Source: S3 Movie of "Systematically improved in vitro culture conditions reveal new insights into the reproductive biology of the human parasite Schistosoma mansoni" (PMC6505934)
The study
The authors recover adult worms from infected mice, keep male-female pairs in different culture media, and examine the reproductive organs, the eggs laid and the larvae that come from them. One medium, ABC169, is Basch's medium 169 with added ascorbic acid, red blood cells and a cholesterol concentrate.

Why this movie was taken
It is part of following eggs laid in culture through later life-cycle stages. Eggs laid on days 15-20 of culture (from the text, in ABC169) were allowed to hatch into miracidia, the larvae that infect snails. Biomphalaria glabrata snails were exposed to these miracidia, and the movie films cercariae, the next free-swimming larval stage, shed from the snails. It is a single greyscale view with no labels; no fluorescent marker or stain is mentioned. The microscope, frame interval, playback speed and scale are not stated; about half of the file's frames are duplicates.

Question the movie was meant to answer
What do the cercariae shed by these snails look like, and what, if any, movement do they show over the recording?

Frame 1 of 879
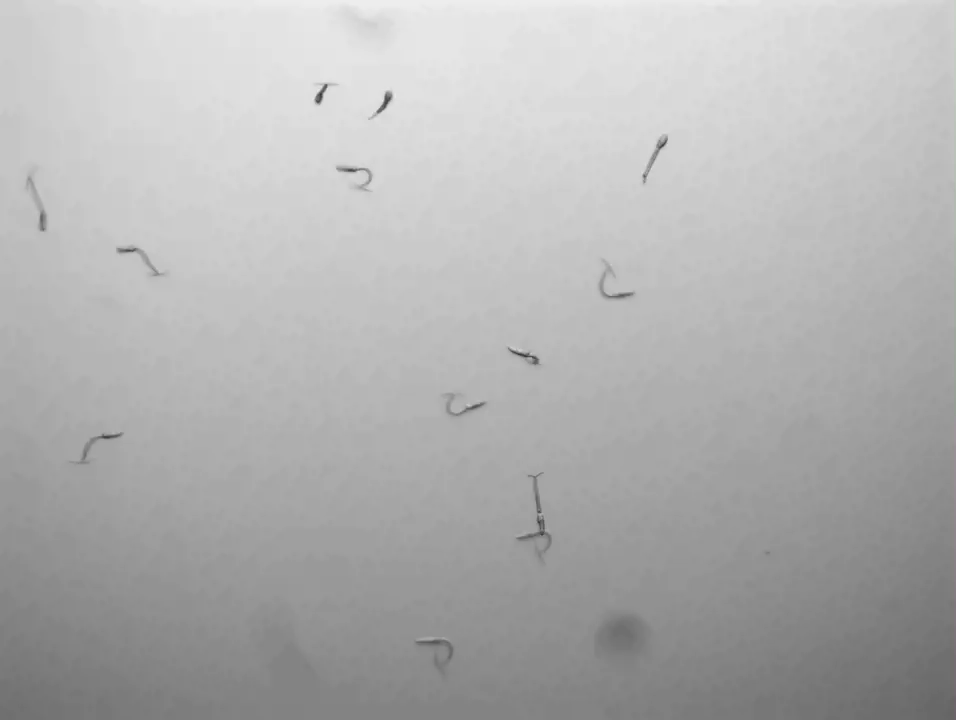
These are cercariae, the larvae that leave the snail and infect mammals. Each has a compact anterior body, which carries the suckers and the penetration glands used to enter skin, joined to a muscular tail that ends in a fork, the furca. From other work, cercariae do not feed and burn stored glycogen, which limits their infective life to about a day or so. Their tail muscles contract on alternate sides to swing the stem, and they swim in bursts, often tail first, with pauses in which they sink slowly. The tail is discarded at skin entry.

About thirteen larvae are present, with the body and tail still joined wherever both can be made out, and several show the furca spread crosswise at the tail tip. So eggs laid in culture have given miracidia able to infect snails and multiply there into cercariae of normal overall form. Several tails are bent into hooks while others are straight, which fits different phases of a tail beat. A resting or contracted larva could hold the same curve, though, and the faint tail ends may be moving or simply out of focus. The very short larvae are probably seen partly end-on. The coming frames must show whether the tails beat and the larvae travel.

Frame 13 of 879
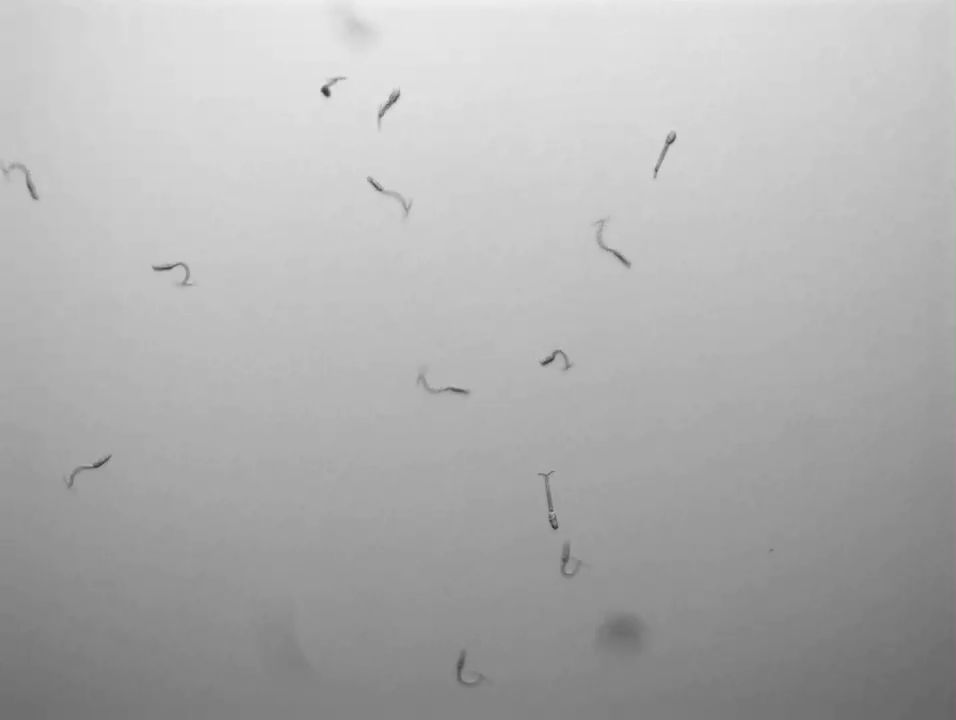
Most of the cercariae are swimming, and they travel tail first. In about nine of the thirteen, the tail switches between hook, closed loop and S shape from one image to the next while the body swings against it. This settles the earlier doubt: their curves are phases of a beat, not held postures. Where body and tail can be told apart, each swimmer shifts toward its furca by roughly half a body-plus-tail length, so the tail pulls the body behind it. Alternating contraction of muscle on the two sides of the tail probably drives this. The beat is too coarsely sampled to give a frequency.

Two larvae stay straight and only drift slightly, one with its furca spread, consistent with the resting phase known from other work. The two short larvae near each other mostly flex in place, with little net travel. They may be rousing or resting against a surface. One swimmer has pulled clear of the resting larva it overlapped, so those two were not joined.

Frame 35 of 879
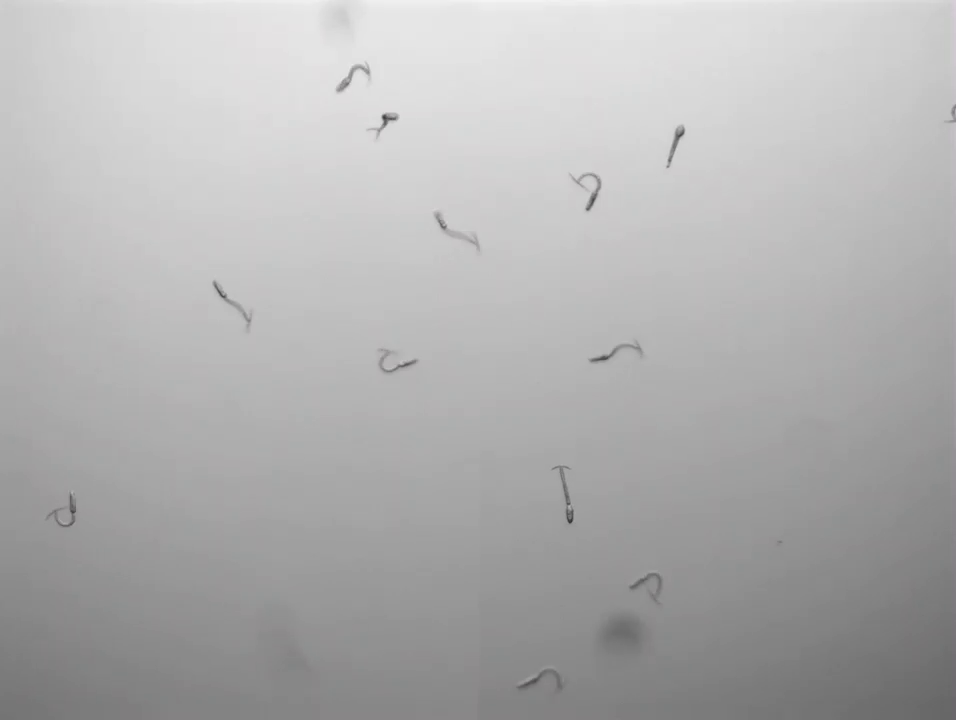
The swimming cercariae keep heading tail first through repeated beats, so this is sustained propulsion rather than isolated twitches. Most swimmers shift about one larval length or more while their tails alternate between loops and S-bends. Their headings differ, including opposite directions, so a current cannot be carrying them all, and no shared attraction is evident. One has left the field while another enters at the opposite side.

The furca often lies crosswise to the tail. In other work on *S. mansoni*, this "T" posture helps it push against water during tail-first swimming; it probably does so here.

The two straight larvae still do not beat. Their slight drift follows a nearby speck, so it is probably mostly passive, although the larva with the spread furca shifts somewhat farther. Of the two short larvae, one now extends its tail and starts to advance, probably after tilting into the image plane; the other still folds and straightens with little travel.

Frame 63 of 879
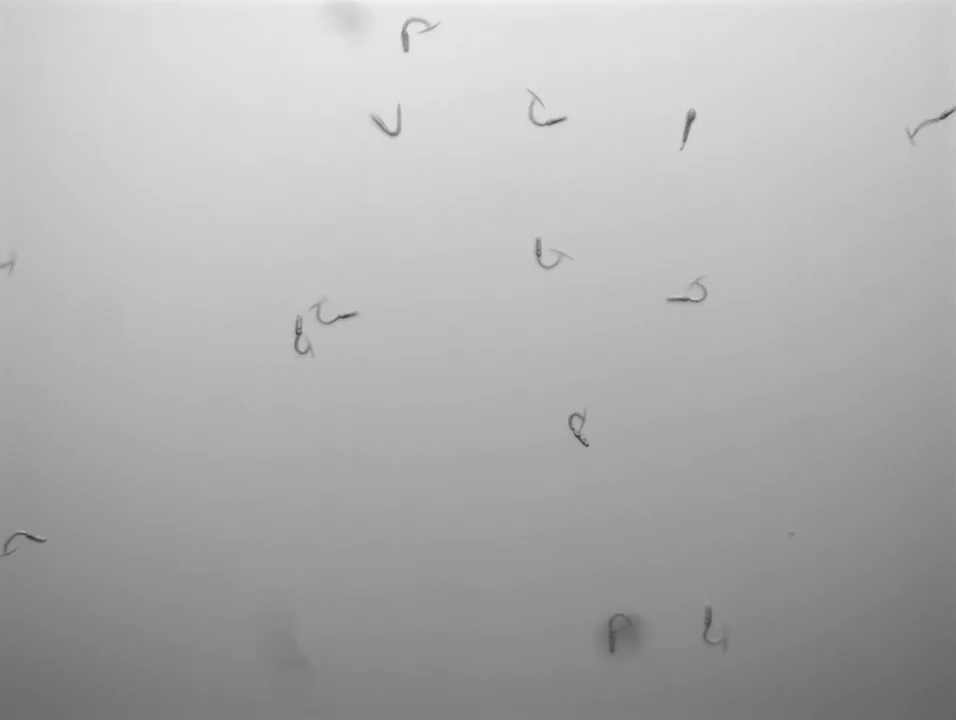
One of the two resting cercariae has started to swim, so its straight posture was a reversible pause, not a loss of tail function. Soon after the previous frame, the larva with the spread furca bends its tail, then passes through repeated hooks and a loop and advances toward its furca by about one larval length. Its neuromuscular system has probably restarted the alternating tail contractions. No contact with another larva precedes this, so the start may be spontaneous, as in the intermittent swimming known from other work.

The other straight larva still shows no beat. It drifts in much the same direction as the nearby speck, about one and a half times as far, so its movement remains largely passive. The short larva near the upper group extends and folds into a V without net travel; it may be held at a surface or be pushing partly along the viewing axis.

The remaining swimmers continue tail first. Two approach from opposite sides and come close together, but their paths simply converge; this does not show attraction.

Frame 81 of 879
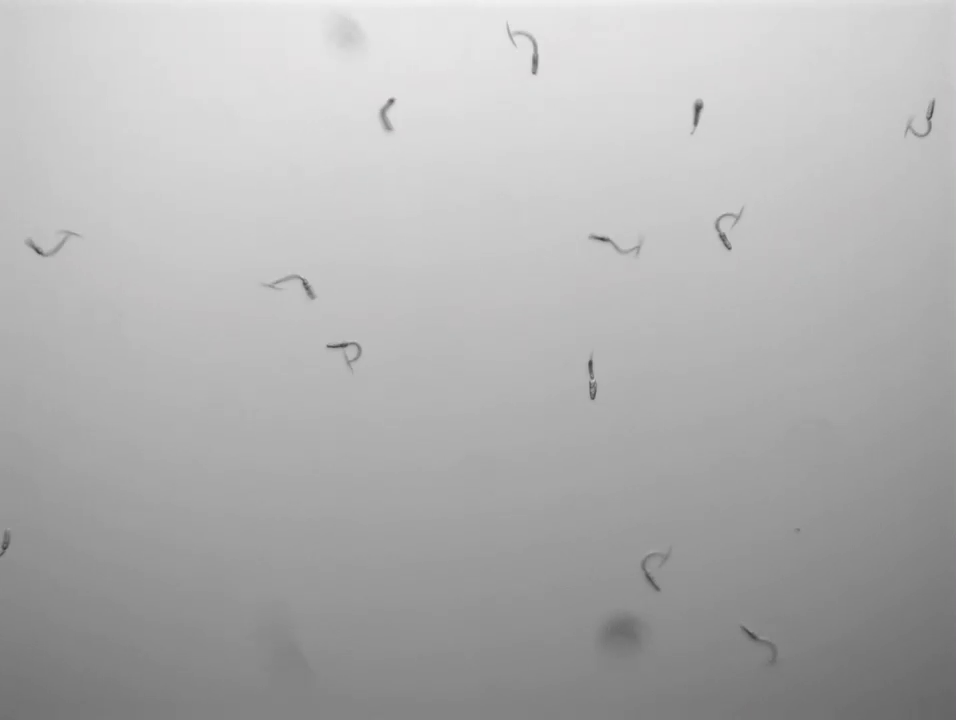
The two cercariae that had come close pass one another and separate, each still travelling toward its own furca. Neither pauses, turns to follow or stays in contact, which strengthens the reading of a chance crossing and gives no sign of attraction. Most other swimmers also keep beating and advance about one larval length; one has left the field and another has come fully into it. The larva that had resumed swimming is still going, so its restart was a sustained bout, not a single twitch.

One swimmer near the centre changes from broad hooks to a narrow, foreshortened line while still advancing. Its body has probably rolled, turning the plane of the tail beat edge-on. Similar tilting may explain the short larva, which shrinks to a compact, near end-on form and re-extends without net travel; brief contact with a surface remains possible.

The last resting larva shows no beat. It drifts body first, opposite to the swimming direction and a little farther than the speck, so this is probably passive.

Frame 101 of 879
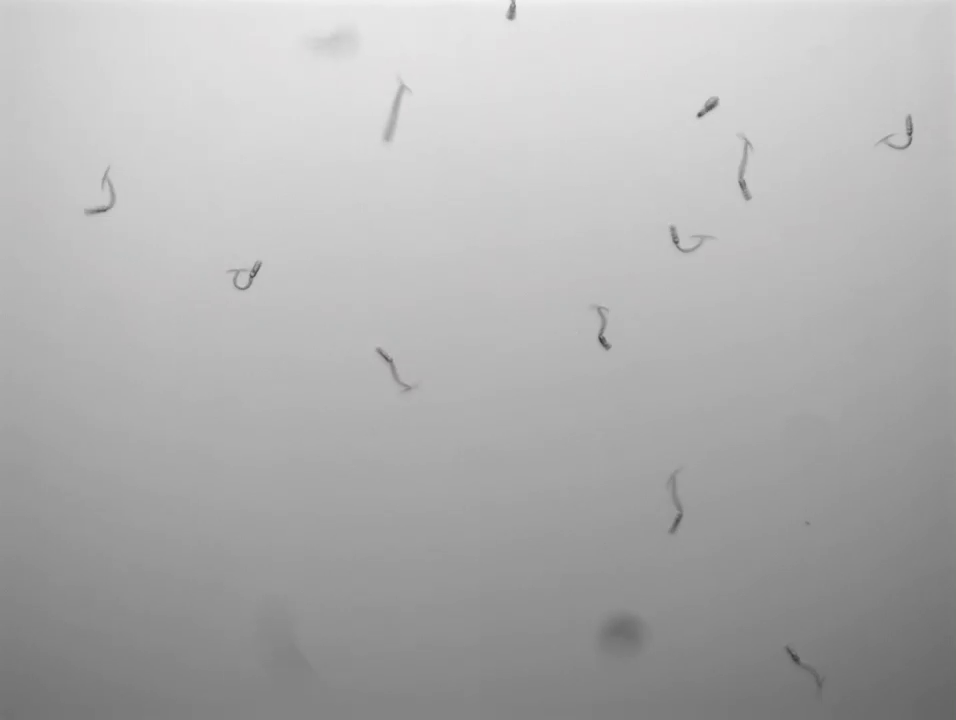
The last resting cercaria has probably begun to rouse. The larva that had been lying straight and drifting, body leading, shortens to a compact form. Late in the interval its long axis swings sharply one way, then the other, too abruptly for the earlier slow drift. It is probably bending its tail while tilted toward the viewer, though a passive tumble is possible. Its net shift still matches the speck, so it has not yet swum across the field.

The short larva nearby reaches full length with its furca visible and beats through hooks and straight phases, so its shortness was foreshortening. It makes little headway in the image but blurs, which favours pushing along the viewing axis over being held at a surface.

The central swimmer that had narrowed to a line shows broad hooks again while advancing furca first, supporting a body roll. The others keep beating and travel up to about one larval length; one leaves the field and another is crossing its edge.

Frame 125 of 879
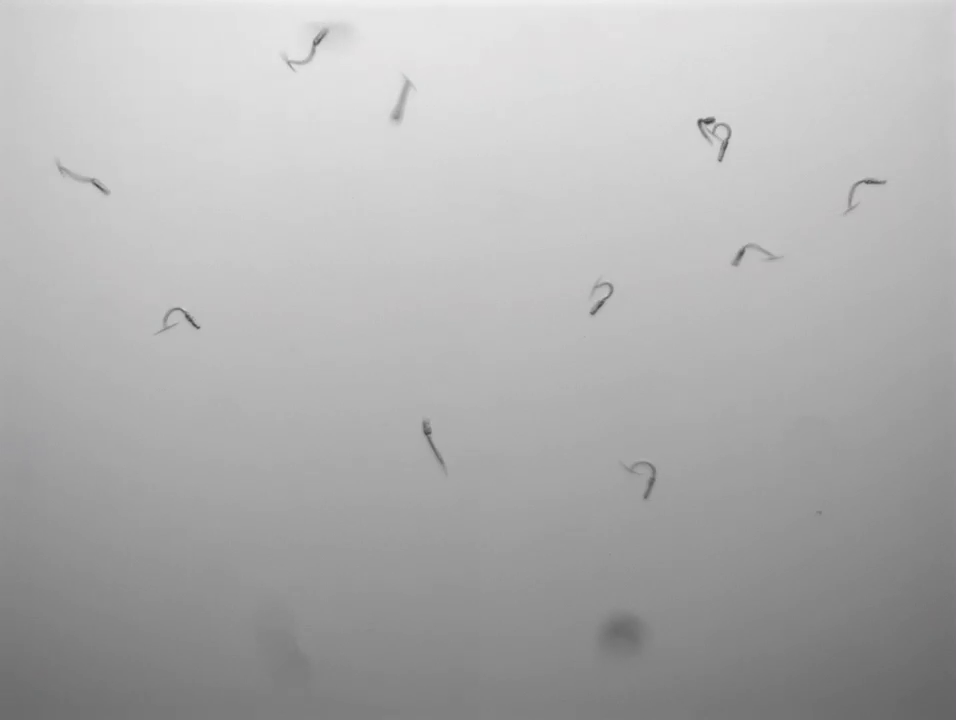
The compact larva suspected of rousing is now clearly active. It bends through coil, hook and V shapes, and it shifts against the drift of the nearby speck, so passive tumbling no longer explains it. Its progress is small, probably because it is tilted toward the viewer. A swimmer arrives furca first; its furca reaches the compact larva near mid-interval and overlaps it later. The abrupt swings had already begun before the two met, so touch did not start the activity, although water moved by the approaching swimmer could have.

Not every larva is beating: a blurred one stays straight with its furca spread and drifts about as far as the speck, which fits a resting phase. Its apparent shortening is probably tilt.

Among the other swimmers, tails curve first to one side and then the other while the body swings in step, and similar postures recur. This supports rhythmic, alternating contraction of the tail muscles. The frequency remains unresolved. Most advance furca first, by up to about one larval length or slightly more; one enters from the edge, and others leave.

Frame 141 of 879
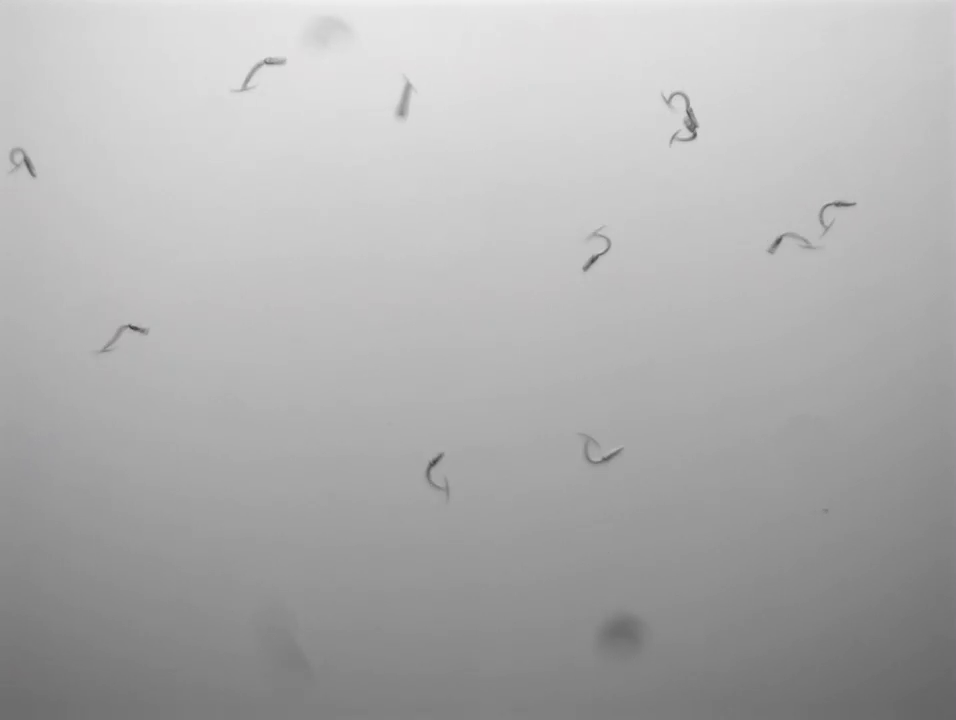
The larva that had been rousing now makes some headway. It extends its tail and shifts a fraction of a larval length toward its furca, against the speck's drift, so its bending has probably become a swimming bout. The swimmer that arrived over it also advances furca first. Their bodies still overlap, and this view cannot separate touching from passing at different depths, but neither stops beating.

The other swimmers keep steady, furca-first headings even as their bodies swing widely to either side. In the two converging from opposite directions near them, the tail bends one way, then the other, and returns to a similar hook while each advances about half a length. The body probably swings largely in recoil, as water resistance balances the turning force of the tail, so alternating strokes cancel the turning but leave net travel.

The blurred larva stays straight and moves no farther than the speck, so its rest continues while its neighbours swim.

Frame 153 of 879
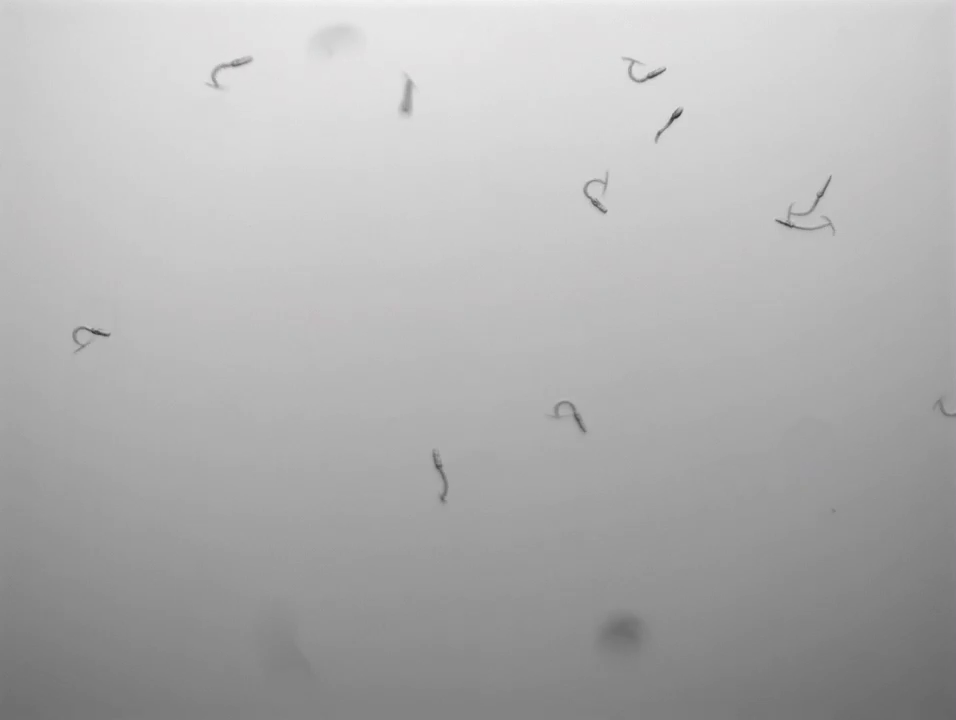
The two overlapping larvae separate without either one halting, so they were not attached. One pulls away furca first by most of a larval length. The other keeps bending but makes little headway, and it repeatedly shortens to a narrow or compact form, so it is probably tilted and beating partly along the viewing axis.

The pair converging from opposite directions now have overlapping tails. For most of the interval both keep swinging through hooks, loops and S-bends, and each gains only part of a length. In the last image both tails are extended and only slightly curved, with the furcae spread; one image cannot tell a pause from the straight phase of a stroke. Their tails may be brushing or crossing at different depths, and there is still no sign of attraction.

Progress varies among active larvae: the central swimmer advances about one length, whereas a lower one flexes to both sides with almost no net travel. Beating therefore does not guarantee movement across this view, probably because body tilt redirects thrust. The blurred larva still rests, drifting no farther than the speck. One swimmer leaves the field and another enters furca first.

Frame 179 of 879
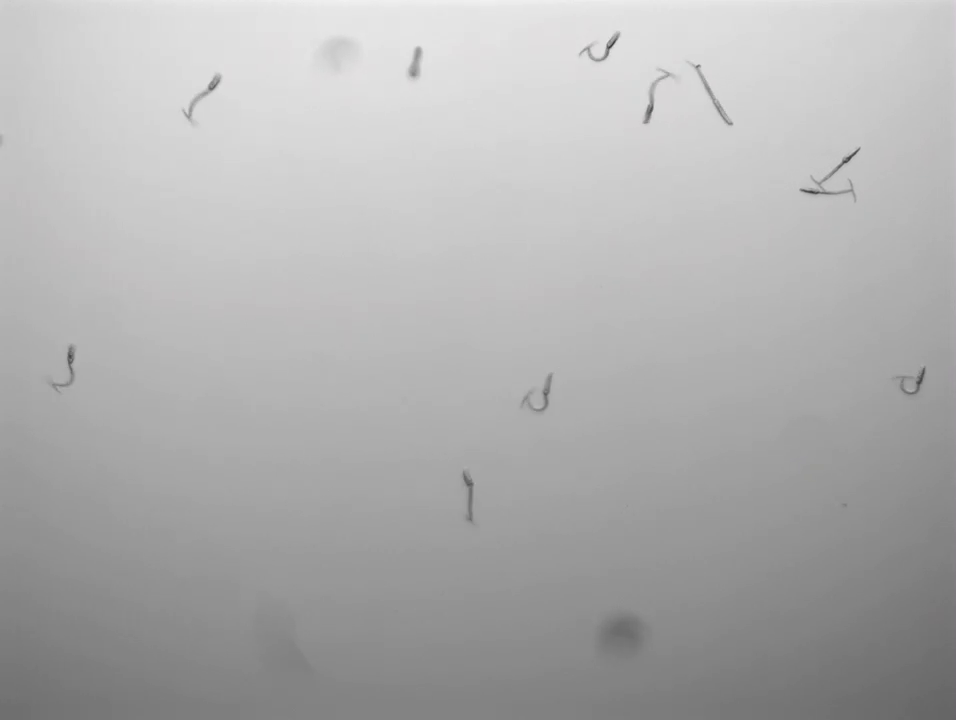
The two cercariae that converged from opposite directions have both stopped beating and entered a straight, spread-furca rest. From the first images of this interval their tails are extended, and they then hold almost the same angle and spacing. Both drift body and tail together in one direction despite facing differently, so the motion is probably passive; it exceeds the speck's drift, perhaps because flow differs with depth. The pauses began at almost the same moment, shortly after the tails overlapped. Contact or entanglement might have triggered them, but coincident rests and a crossing at different depths remain possible.

The blurred larva that had been resting now repeatedly compacts and curls, shifting farther than the speck, so it has probably resumed beating. Pausing thus remains an individual state, not a field-wide decline. Most neighbours still swing their tails from side to side; one beside the pair gains about one and a half larval lengths or slightly more, furca first, while the lower larva advances only about half a length.

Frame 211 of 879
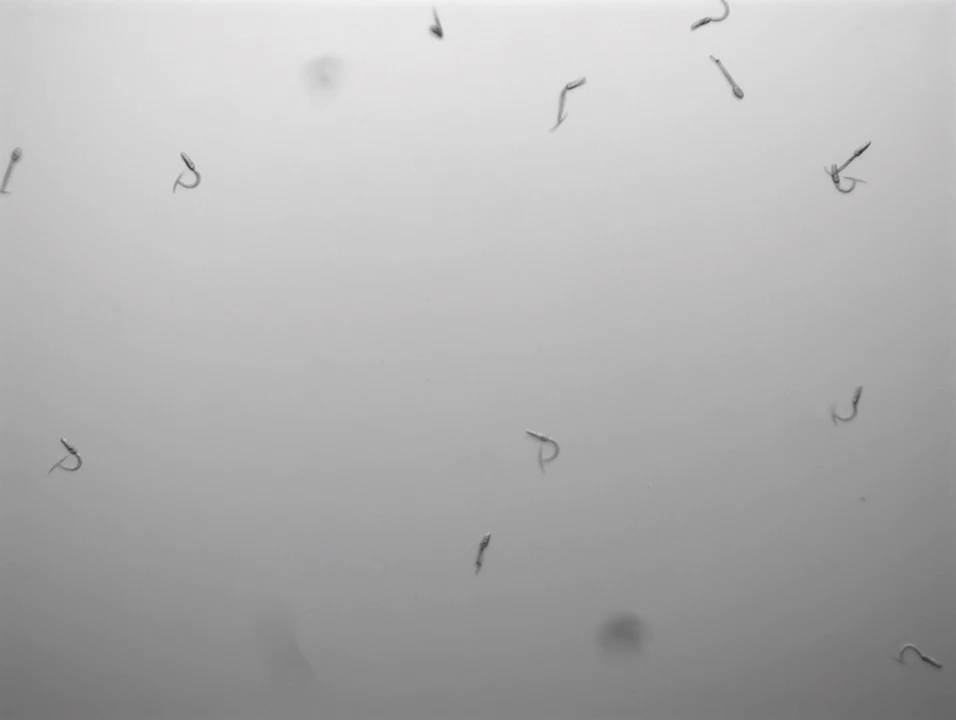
One member of the paused pair restarts at the very end of this interval. Both larvae hold straight, spread-furca postures until then and drift about as far as the speck, so they are resting passively. In the last image the lower larva folds its tail into a hook and swings its body, while its partner is still straight. Their rests did not end in the same instant, but a single image is too little to show whether the partner responds. The lower larva folds freely, which weakens entanglement as the cause of the pause, though contact could still have triggered it.

Another larva near the pair keeps a straight tail and moves little more than the speck, so it is probably resting too. Its slender body becomes shorter and rounder, so body-wall muscle may contract while the tail stays quiet, although tilt could contribute.

Elsewhere, beating continues, mostly gaining about one larval length furca first. The lower swimmer now matches this pace, so its earlier poor progress was temporary. A new swimmer enters furca first.

